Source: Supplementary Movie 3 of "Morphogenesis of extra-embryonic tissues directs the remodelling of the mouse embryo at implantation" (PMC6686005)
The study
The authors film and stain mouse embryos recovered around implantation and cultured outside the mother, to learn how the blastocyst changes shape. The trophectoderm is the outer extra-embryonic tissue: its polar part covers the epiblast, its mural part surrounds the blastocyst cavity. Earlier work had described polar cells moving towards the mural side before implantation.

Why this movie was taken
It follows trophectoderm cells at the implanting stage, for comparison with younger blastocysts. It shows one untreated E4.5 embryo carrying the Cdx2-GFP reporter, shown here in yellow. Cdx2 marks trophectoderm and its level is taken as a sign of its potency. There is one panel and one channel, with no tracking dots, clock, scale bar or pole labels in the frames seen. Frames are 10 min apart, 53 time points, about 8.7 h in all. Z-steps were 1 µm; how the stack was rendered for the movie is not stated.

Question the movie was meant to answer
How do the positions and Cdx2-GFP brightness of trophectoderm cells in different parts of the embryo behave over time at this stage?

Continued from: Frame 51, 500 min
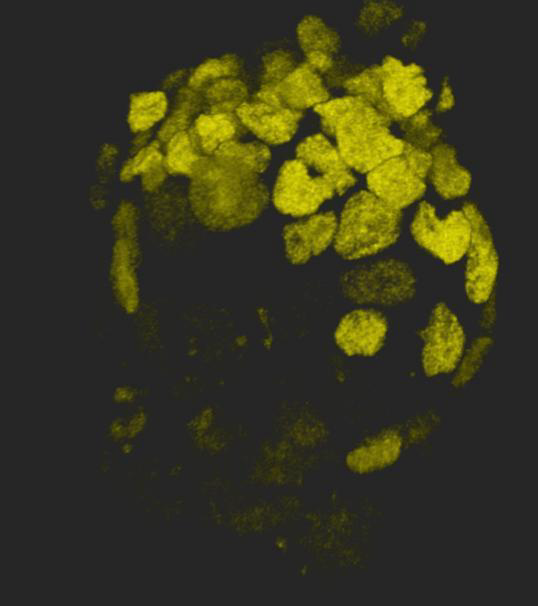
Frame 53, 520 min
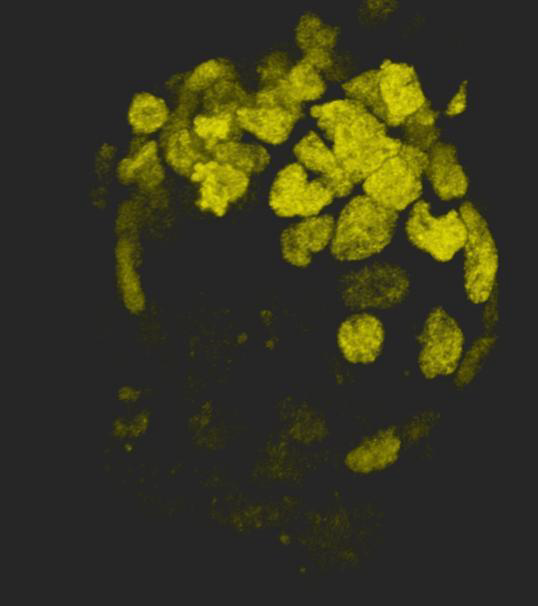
The border cell has finally left mitosis, so its long delay was not a permanent arrest. Its Cdx2-GFP is still dispersed at 510 min, after about 140 min, but by 520 min the dome has collapsed into one smaller, bright, knobbly nucleus, as expected when a re-formed envelope re-imports the reporter. Without a visible sister, the cell may have slipped out of mitosis undivided, leaving a lobed tetraploid nucleus; a daughter hidden in depth is equally possible. High Cdx2 returns, so the long dimming was again dilution, and the nucleus stays at the cap's border.

Elsewhere nuclei shift only slightly. The bright flank daughter is rounder and keeps its contrast with the dim mural neighbour.

Over this movie, polar cells divide mostly within a cap that loses only about a tenth of its Cdx2-GFP, while several undivided front mural nuclei faded almost to background and other mural nuclei stayed bright. The Cdx2 difference between the regions has therefore steepened, unevenly. No long-range polar-to-mural migration is evident, though one border division may have placed a daughter across.

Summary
Polar trophectoderm covers the epiblast. In other work, epiblast Fgf4 maintains the stem state of the polar lineage (PMC10157138), while mural cells around the cavity lose Cdx2 from about E4.0, partly under uterine influence (PMC8967280), and become giant cells (PMC9425295). Here the presumed polar cap keeps strong nuclear Cdx2-GFP throughout, and the mural wall is dimmer on average from 0 min. Polar cells divide repeatedly: the reporter disperses when the nuclear envelope breaks down, then returns to daughter nuclei within the cap (0-20, 30-50 and 50-90 min). Transient dimming therefore reports mitosis, not lost potency. Mural cells also divide, one pair forming by 50 min and a bright flank cell dividing at 160-200 min. Other front mural nuclei do not visibly divide and fade progressively. The cap is domed at 60 min, flatter and broader by 240 min, then looser and more irregular at 400-520 min, with lobed and loosely attached nuclei at its outer edge. Turning of the embryo explains part of that change and much of the apparent cell movement.

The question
The movie answers it largely. Bright polar nuclei stay in the cap, and none is seen travelling into the mural wall; 0, 60, 240, 400 and 520 min show this. The exception is local: at 320-340 min a border division may have left a daughter just across. A second E4.5 embryo tracked in the same paper agrees, its polar cells keeping their distance from mural ones, and the paper's E3.5 embryo is presented as showing flow toward the mural side. So flow appears to have stopped by this stage. Meanwhile the Cdx2 difference steepens. Between 60 and 240 min three front mural nuclei lose about 70-85% of their Cdx2-GFP, whereas the cap loses about 7% and a mural nucleus at the opposite border also loses about 7%. Uniform bleaching cannot produce that contrast, which fits a developing polar-to-mural Cdx2 gradient and declining mural potency. Nuclear flattening, depth, rolling and display scaling may exaggerate it, and stable GFP can lag behind Cdx2. One embryo without pole labels or tracks cannot exclude hidden or slow exchange.

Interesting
First, mitoses seem to lengthen during filming: the reporter is dispersed for 10-30 min in the first cap divisions, about 60 min in an outer dome (260-320 min), at least 90 min in a flank cell (370-460 min), and about 140 min in a cap-border cell. That last cell shows a single knobbly nucleus at 520 min; it may have slipped from mitosis as a tetraploid cell, or a sister may lie hidden. Strong blue light prolongs mitosis in human cells (PMC10620154), so light stress is a candidate. The delays are fairly certain, their cause and outcome are not. Histone and membrane reporters, with lower light doses, would test slippage and phototoxicity.

Second, loss of Cdx2 is uneven among mural cells. The fading front nuclei are not seen to divide, whereas several cells that keep or regain signal do, including the flank cell and a round mural nucleus that re-forms at 320 min. A daughter of the flank division stays bright beside a dim nucleus through 520 min, despite turning. Cycling may go with retained Cdx2, or bright cells may have arrived recently from the cap. I am moderately confident that the difference is real; lineage tracing with Cdx2 antibody and EdU staining would test its cause.

Third, bright irregular fragments at the mural end are abundant at 0 min and have mostly gone by 150 min, while the cap has hardly dimmed, so bleaching alone is unlikely. Similar fragments lie at the mural end of the second E4.5 embryo. They may be dying-cell remnants being cleared or autofluorescent vesicles, and turning could also hide them. My confidence in their identity is low; caspase staining and reporter-negative embryos would distinguish these.

